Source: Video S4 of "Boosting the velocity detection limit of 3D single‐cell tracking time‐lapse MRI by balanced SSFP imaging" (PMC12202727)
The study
The authors test balanced steady-state free precession (bSSFP) MRI at 9.4 T for following single iron-labelled cells, in rotating phantoms containing iron particles and in living mouse brains.

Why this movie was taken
It is the in vivo example of the 3D radial, interleaved version. An anaesthetised female C57BL/6 mouse was imaged 24 h after intravenous iron-oxide nanoparticles, which label cells in vivo. Iron locally reduces signal, so a labelled cell is expected as a small dark spot; small vessels can also look dark. One axial brain slice is shown three ways from the same scan. Left (FS): fully sampled, 10 timeframes of about 8 min. Middle (US): undersampled, each frame using one fifth of the data, 50 subframes of about 1 min 36 s. Right (CS): the same subframes with compressed sensing reconstruction. Red arrowheads were added by the authors. Clocks read h:min:s; total scan about 80 min. Voxels 77 µm isotropic; scale bars 2 mm.

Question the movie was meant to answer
What can be seen of small dark spots in the brain over time, and how does this compare between the three reconstructions?

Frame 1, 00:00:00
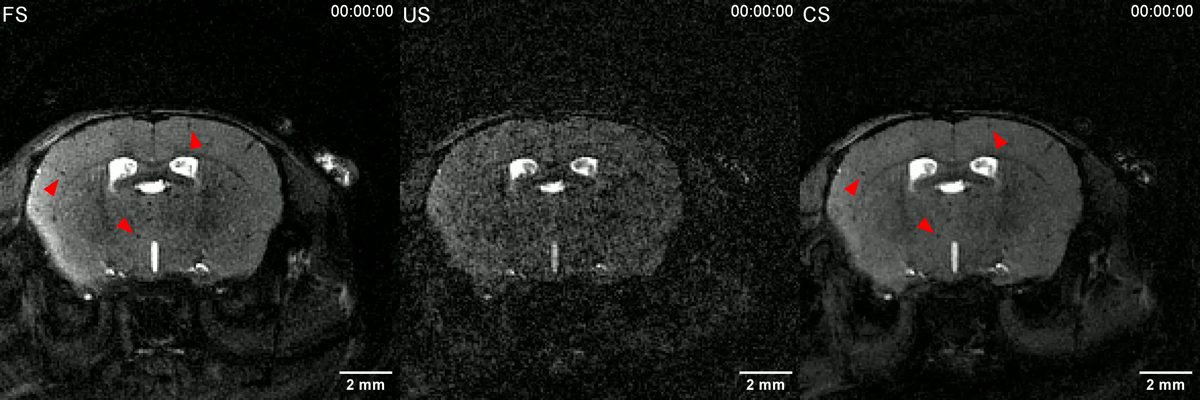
The mouse brain is seen here in cross-section, with its blood supply patrolled by immune cells. Cortex arches over the lateral ventricles, with thalamus and hypothalamus below. Fluid makes the ventricles and the midline slit of the third ventricle bright, and darker tissue inside the lateral ventricles is probably choroid plexus.

From other work, phagocytes, notably blood monocytes, take up injected iron oxide, and some monocytes crawl along vessel walls at roughly 10 µm per minute. Iron disturbs the magnetic field beyond the cell itself, so one loaded cell can darken a 77 µm voxel. A cell carried in flowing blood would cross many voxels and leave no lasting spot, so the scan favours arrested or slow cells. With an intact blood-brain barrier, these are probably inside vessels.

At this first timepoint, discrete dark spots are scattered through cortex and deep brain, including the three marked in dorsal cortex, lateral cortex and near the hypothalamus. They stand out in FS and CS, whereas noise in US makes single spots hard to trust. One frame cannot separate labelled cells from small vessels cut across; the dorsal spot is slightly elongated, as a penetrating vessel could be. Persistence, disappearance or displacement over 80 minutes is the test.

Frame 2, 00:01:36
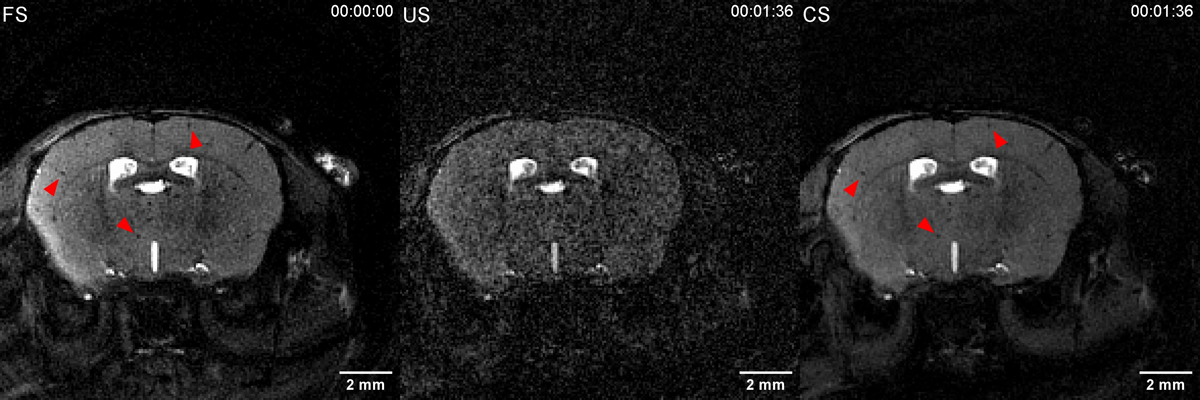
The candidate labelled cells have not visibly moved. In CS the marked spots in dorsal cortex, lateral cortex and near the hypothalamus stay dark in the same places, and the ventricles keep their outlines, so the head held still too. This is what arrested cells would do, but it is a weak test: a monocyte crawling at about 10 µm per minute would cover only some 16 µm in this interval, a fifth of a voxel. Stationary, slowly crawling and vessel-derived spots therefore all remain possible.

The fine dark speckle in US rearranges throughout the brain and beyond it, which is noise rather than cells coming and going. FS is still its first 8-minute timeframe, so it adds no independent evidence of persistence. The steadiness in CS also needs some caution if its reconstruction favours similarity between neighbouring timepoints, which could hide a brief change.

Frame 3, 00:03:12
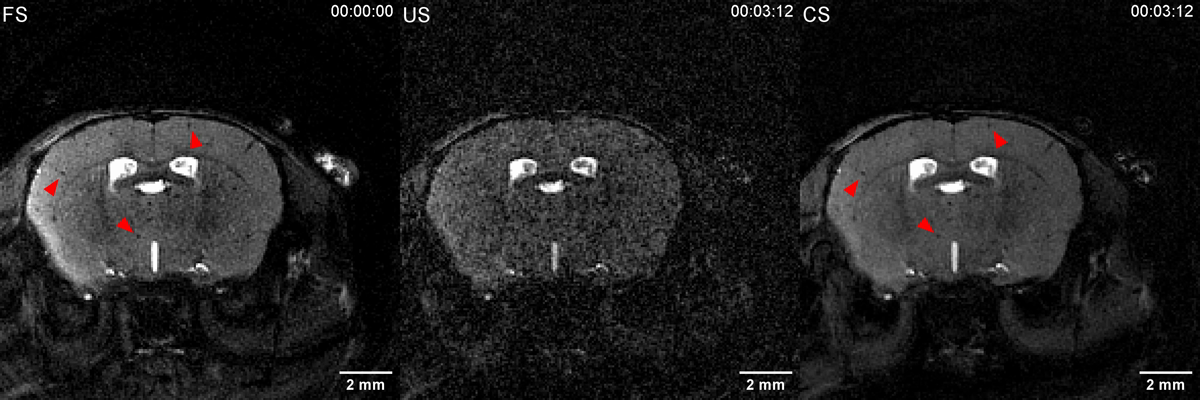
The marked candidate cells again show no visible displacement: in CS, the dark spots in dorsal cortex, in lateral cortex and near the hypothalamus stay at the same anatomical sites for a third subframe. Arrested cells would do this, but a monocyte crawling at 10 µm per minute would have moved only about 32 µm since the start, still less than half a voxel, and a vessel cut across would also stay put.

The ventricles and the probable choroid plexus inside them keep their positions even in noisy US, so the brain itself has not shifted by any visible amount. US therefore independently supports a stable head, but not the persistence of single spots, because its fine speckle rearranges again and can hide or mimic a labelled cell. FS still shows its first timeframe, so the independent check on the CS spots has yet to come.

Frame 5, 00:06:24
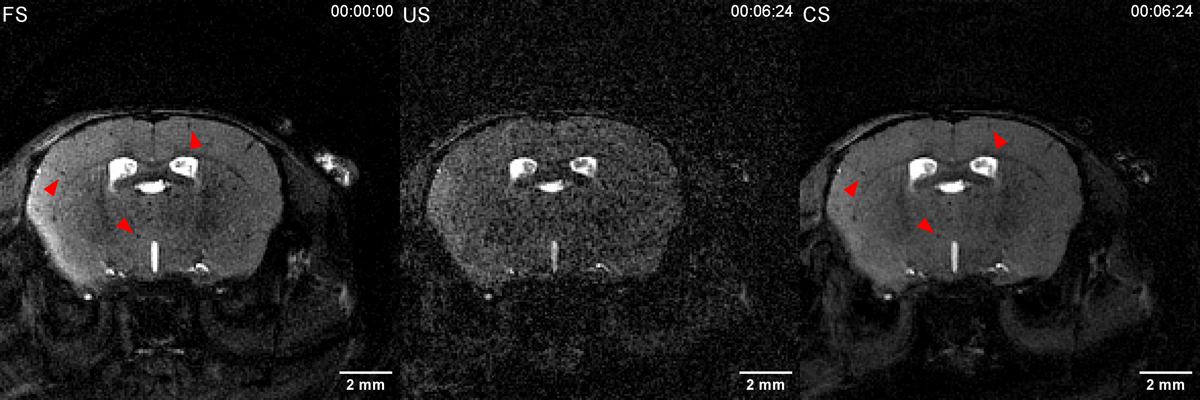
The marked candidate cells still show no resolvable displacement in CS, so within this first block they look arrested, very slow or fixed. But CS tests this less than it seems to. Its fine grain, which should be fresh noise in every subframe, is still largely the same as at 00:00:00, whereas the grain in US is entirely different each time. The five CS subframes are therefore close to one shared picture, and a small movement or brief change inside the block could be hidden. A monocyte crawling straight at 10 µm per minute would by now be about 64 µm from its start, still less than one voxel.

This subframe completes the first FS timeframe, which pools the same eight minutes. A cell that had crossed many voxels would probably have been smeared there, yet the lateral cortical and deep spots are compact. The dorsal spot is stretched over two to three voxels at right angles to the cortical surface, as a penetrating vessel, or a cell creeping along one, could be. US still shows stable ventricles but no trustworthy single cells.

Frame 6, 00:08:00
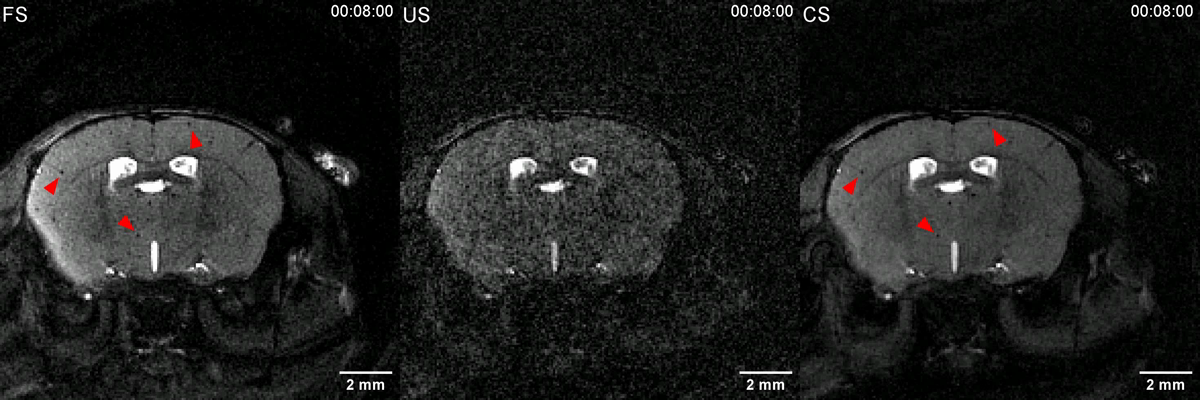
Most candidate labelled cells are holding their positions, and this is the first independent evidence for it: FS has moved to its second eight-minute timeframe, built from new data. The marked spots in dorsal cortex, lateral cortex and near the hypothalamus return at the same sites to within about a voxel, as do several unmarked spots, including a pair just below the ventricles near the midline. Random noise would be unlikely to repeat so faithfully.

Between the midpoints of the two FS timeframes, a straight crawl at 10 µm per minute would cover about 80 µm, roughly one voxel, so only slow crawling or arrest fits, and fixed vessels still do too. The lateral cortical spot looks darker and more compact, while an unmarked spot in dorsal cortex on that side is fainter. With one comparison, this could be noise or a subvoxel shift rather than cells arriving or leaving. CS agrees on the marked sites; US still cannot resolve them reliably.

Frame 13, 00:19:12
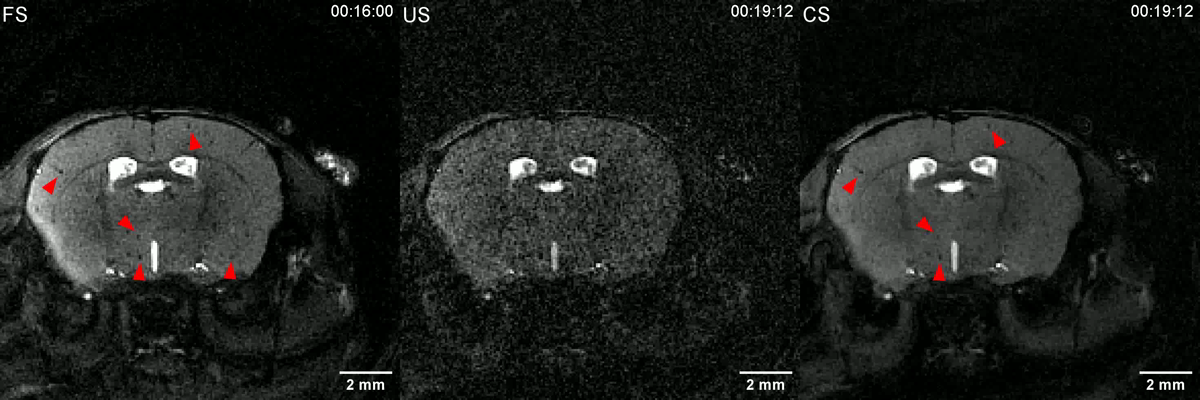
A labelled cell has probably newly arrested in the hypothalamus beside the third ventricle. FS, now in its third eight-minute timeframe, has a distinct dark spot there, where the previous timeframe had at most a faint darkening. CS shows it too from 00:16:00, though from the same data. The brain has held still in plane to well under a tenth of a voxel between these timeframes, and a fixed vessel should not then appear, so appearance favours a cell. No approach track is visible: it may have stopped out of flowing blood, or crawled in from an adjacent slice only about 77 µm away. A second newly marked site, near the brain base on the opposite side, is no darker than ordinary noise in FS and is not marked in CS, so it is not a secure arrival.

Two of the original spots hint at crawling. The lateral cortical one has crept the same way in both FS steps, about 85 µm toward the cortical surface since the start, and a thin dark line, probably a penetrating vessel, runs from it to that surface. The dorsal one lies about 0.1 mm deeper than in the previous timeframe. Each shift is only about a voxel, so it is not yet proof. The deep spot has not moved. US cannot reliably show any of this.

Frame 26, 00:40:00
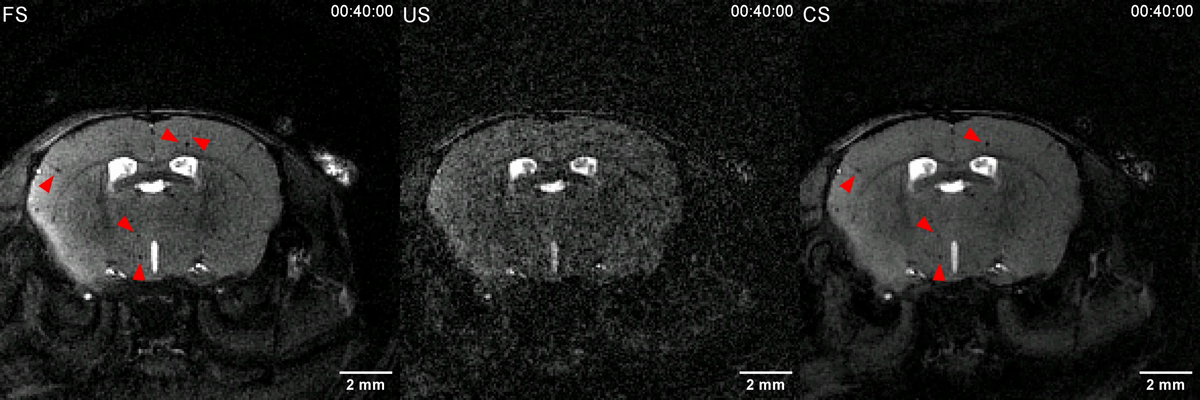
Two candidate cells in cortex are probably crawling, perhaps along penetrating vessels, while a further one has arrested. The original dorsal spot sinks deeper in each FS timeframe, by about 0.23 mm between those starting at 00:16:00 and 00:32:00, or some 14 µm per minute. Patrolling monocytes in microvessels crawl at about 12 µm per minute (PMC5742122). The spot fades on the way; at 00:40:00 its mark is gone from CS and FS has nothing above noise there, so the cell has left or become too faint. The lateral cortical spot creeps the other way, outward along the thin dark line toward the surface, about 0.12 mm in 24 minutes. The brain holds still in plane to about a tenth of a voxel, so in-plane head movement does not explain these tracks, although a slanted vessel cut by a slowly drifting slice could imitate one.

A new compact spot deeper in dorsal cortex is clear from 00:24:00 and persists through three FS timeframes. The sinking spot was still visible about 0.5 mm above it at 00:24:00 and 00:32:00, so this is a second cell rather than the first one arrived. An unmarked spot also emerges in the thalamus on this side by 00:32:00.

The periventricular spot has stayed within about half a voxel for 24 minutes, so this cell has stopped. The deep spot also holds. The site near the brain base is no longer marked and looks like noise. US cannot follow these changes.

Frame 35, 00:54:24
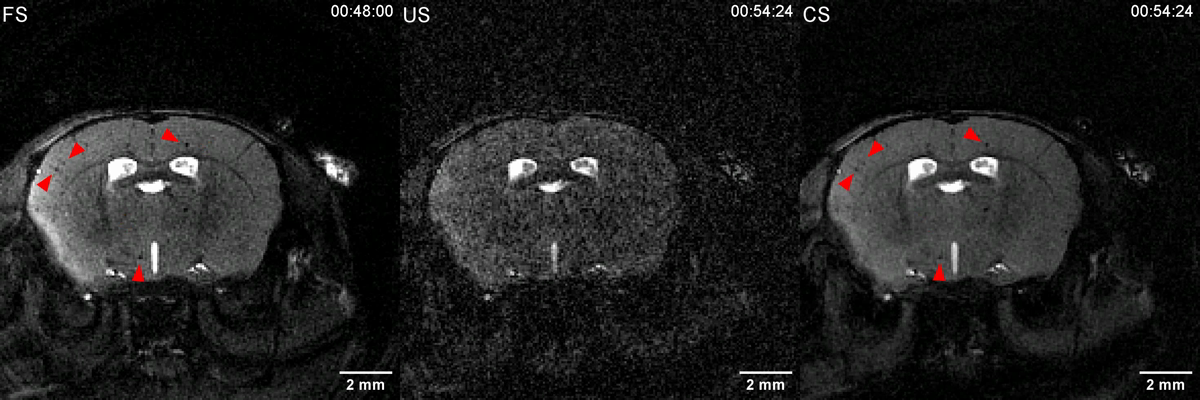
Labelled cells are probably turning over: one site loses its spot while another gains one. A dark spot newly marked in dorsolateral cortex, about 0.4 mm from the lateral cortical one, appears in both FS and CS from 00:48:00, though it is among the weaker marked spots and both reconstructions share the same data. The older lateral spot is still visible beside it, which favours a second cell stopping. That older spot has crept a little further outward, about 0.27 mm in all since the start, or 5 to 6 µm per minute, though it is now fainter.

The deep spot above the hypothalamus, steady for six FS timeframes, is gone in both reconstructions. FS also drops its mark on the original dorsal spot, which had already sunk into noise. Detachment into flow or a crawl into an adjacent slice could explain such losses. A fixed vessel would not readily vanish in a still brain, but the ventricle edges change slightly more across this step than across the ones before it, so a small slice shift may contribute.

The later dorsal spot, the one beside the third ventricle and the unmarked thalamic one all come through that step, so a shift cannot explain everything, and for these arrest fits well. US cannot resolve this turnover.

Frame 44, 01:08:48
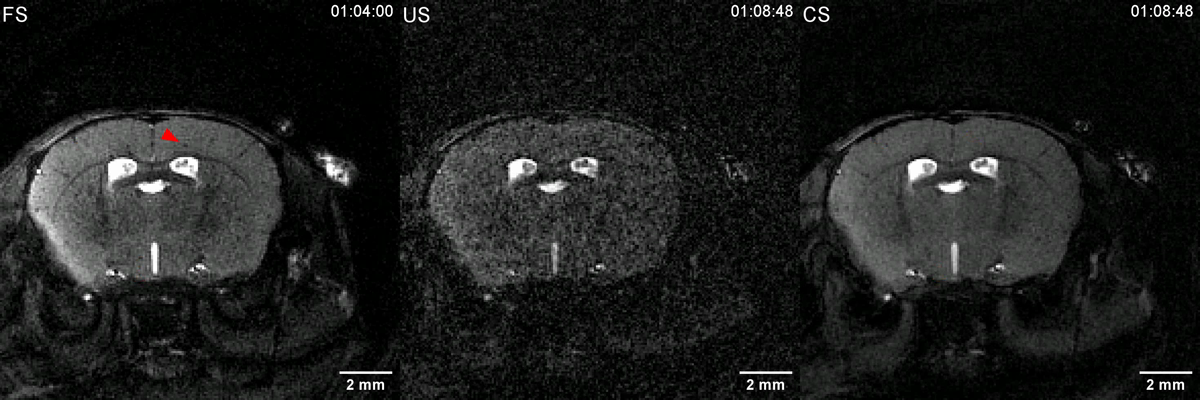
Labelled cells have probably continued to leave their sites, but part of this loss may be apparent. The lateral cortical spot goes first: after its slow outward creep it has faded into noise in the FS timeframe starting at 00:56:00. The dorsolateral and periventricular spots last through that timeframe, roughly 16 and 48 minutes after their arrivals, long enough to suggest cells held at a vessel wall or lodged in a capillary. Both are then unmarked from 01:04:00, in FS and CS alike.

The later dorsal spot drops to about half its contrast at the same step, and the unmarked thalamic spot disappears. Cells millimetres apart should detach independently, so weakening at many sites together hints at a shared cause, such as a change in blood flow, in image contrast, or a slight drift across the slice. The brain has not moved in plane, and its fixed anatomy changes no more at this step than at others, so an abrupt shift is not supported. Because the spots are updated essentially every eight minutes, the losses need not have been truly simultaneous.

The dorsal cortical spot remains marked in FS, about 40 minutes after it became clear, but not in CS. As both use the same data, CS has probably smoothed away a weak signal. US still cannot follow any of these spots.

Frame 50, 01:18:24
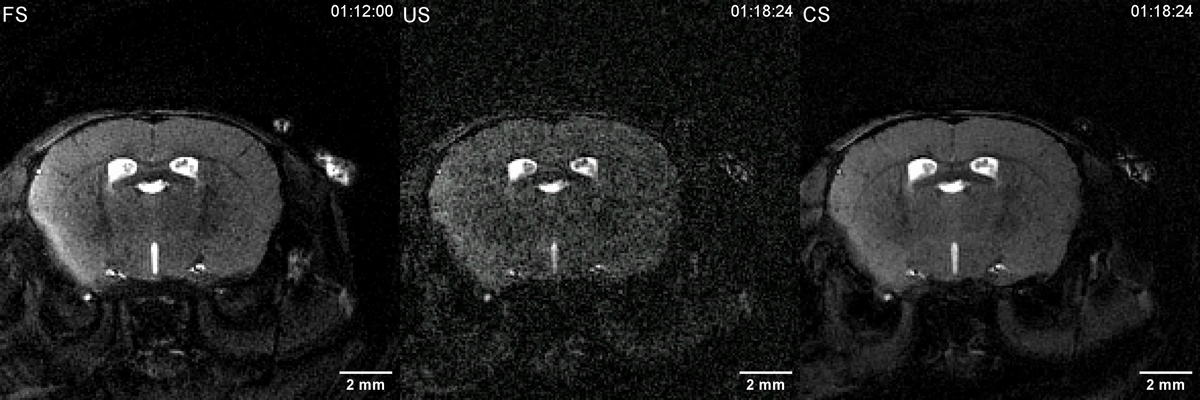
The last marked cell candidate fades from view in dorsal cortex, but its departure is not secure. FS drops its mark in the final timeframe, starting at 01:12:00, about 48 minutes after the spot became clear, and has only noise there. CS, from the same data, still has a faint unmarked darkening at the site. Release into flow, a crawl out of the slice, or a signal sinking into noise all remain possible.

The ventricles, and thin dark cortical lines that are probably penetrating vessels, remain in FS and CS, as fixed anatomy should. Unmarked dark spots lie at the inner end of the line that the lateral cortical spot had followed. They could be cells, or part of that vessel brought into the slice by slow drift, which keeps some doubt over the lateral track.

Over the scan, marked spots behaved in two ways. The dorsal and lateral cortical ones shifted by several voxels over tens of minutes, at speeds expected of patrolling monocytes. The deep, periventricular and later dorsal ones stayed within about a voxel, or crept little further, and then faded. Together this fits some labelled cells crawling and others arresting and releasing, without proving cell identity. FS shows the spots most securely, CS shows the stronger ones but can lose weak ones, and US resolves only large anatomy.

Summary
The mouse brain is probably sampled by iron-loaded immune cells, most likely blood monocytes, some crawling along small vessels and others stopping for a while. Two marked cortical spots moved. The dorsal one sank about 0.3 mm deeper between 00:08:00 and 00:32:00, fading as it went, and was lost in noise by 00:40:00. The lateral one crept about 0.27 mm outward, along a thin dark line that is probably a penetrating vessel, between 00:00:00 and 00:48:00. These speeds, about 14 and 6 µm per minute, are near those of patrolling monocytes in microvessels, 9 to 17 µm per minute (PMC5742122). Other spots stayed put: the deep one until 00:40:00, one beside the third ventricle from 00:16:00 to 01:04:00, one deeper in dorsal cortex from 00:24:00 to about 01:12:00, and a weaker dorsolateral one from 00:48:00 to 01:04:00. Nothing was marked at the end.

In similar scans of healthy mice, stationary and moving spots appeared after iron labelling, whereas unlabelled mice showed no moving or long-lasting ones (PMC6015069). This supports cells, but this movie has no such control.

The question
Partly answered. Dark spots persist, move by several voxels, appear and vanish over minutes to tens of minutes. Cell identity, vessels cut across and slow slice drift remain unresolved. FS shows the spots most clearly: compare 00:08:00, 00:24:00 and 00:32:00 for the dorsal track, and 00:00:00 with 00:48:00 for the lateral one. CS recovers the stronger spots but can lose weak ones. Its subframes share most of their fine grain within each eight-minute block and change mainly at block boundaries, so here it does not visibly time events more finely than FS. In the rotating phantom (Video S3) CS does change from one subframe to the next. US shows ventricles but no trustworthy single spots.

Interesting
1. The two moving spots travelled in opposite senses, one away from the cortical surface and one toward it. Monocytes may crawl with or against flow, as patrolling ones do in some other microvessels, or one may be in an arteriole and the other in a venule. Low confidence, with two tracks, and a slanted vessel cut by a drifting slice could imitate either. Two-photon imaging of labelled monocytes with a plasma dye and measured flow direction would test it.

2. Stationary spots that both arrived and left stayed about 16 to 48 minutes. This could reflect adhesion to the vessel wall or capillary plugging. Low confidence, with three events timed in eight-minute steps. Imaging capillary flow with and without integrin blockade would separate these.

3. Dark spots, marked and unmarked, weaken together from 01:04:00, although the brain had not moved in plane and the picture was no blurrier. Fewer cells may be arresting, perhaps as anaesthesia alters blood flow, but image contrast or slow drift across the slice could do the same; confidence is low. Counting spots through the registered 3D volume while monitoring flow and temperature would separate these.

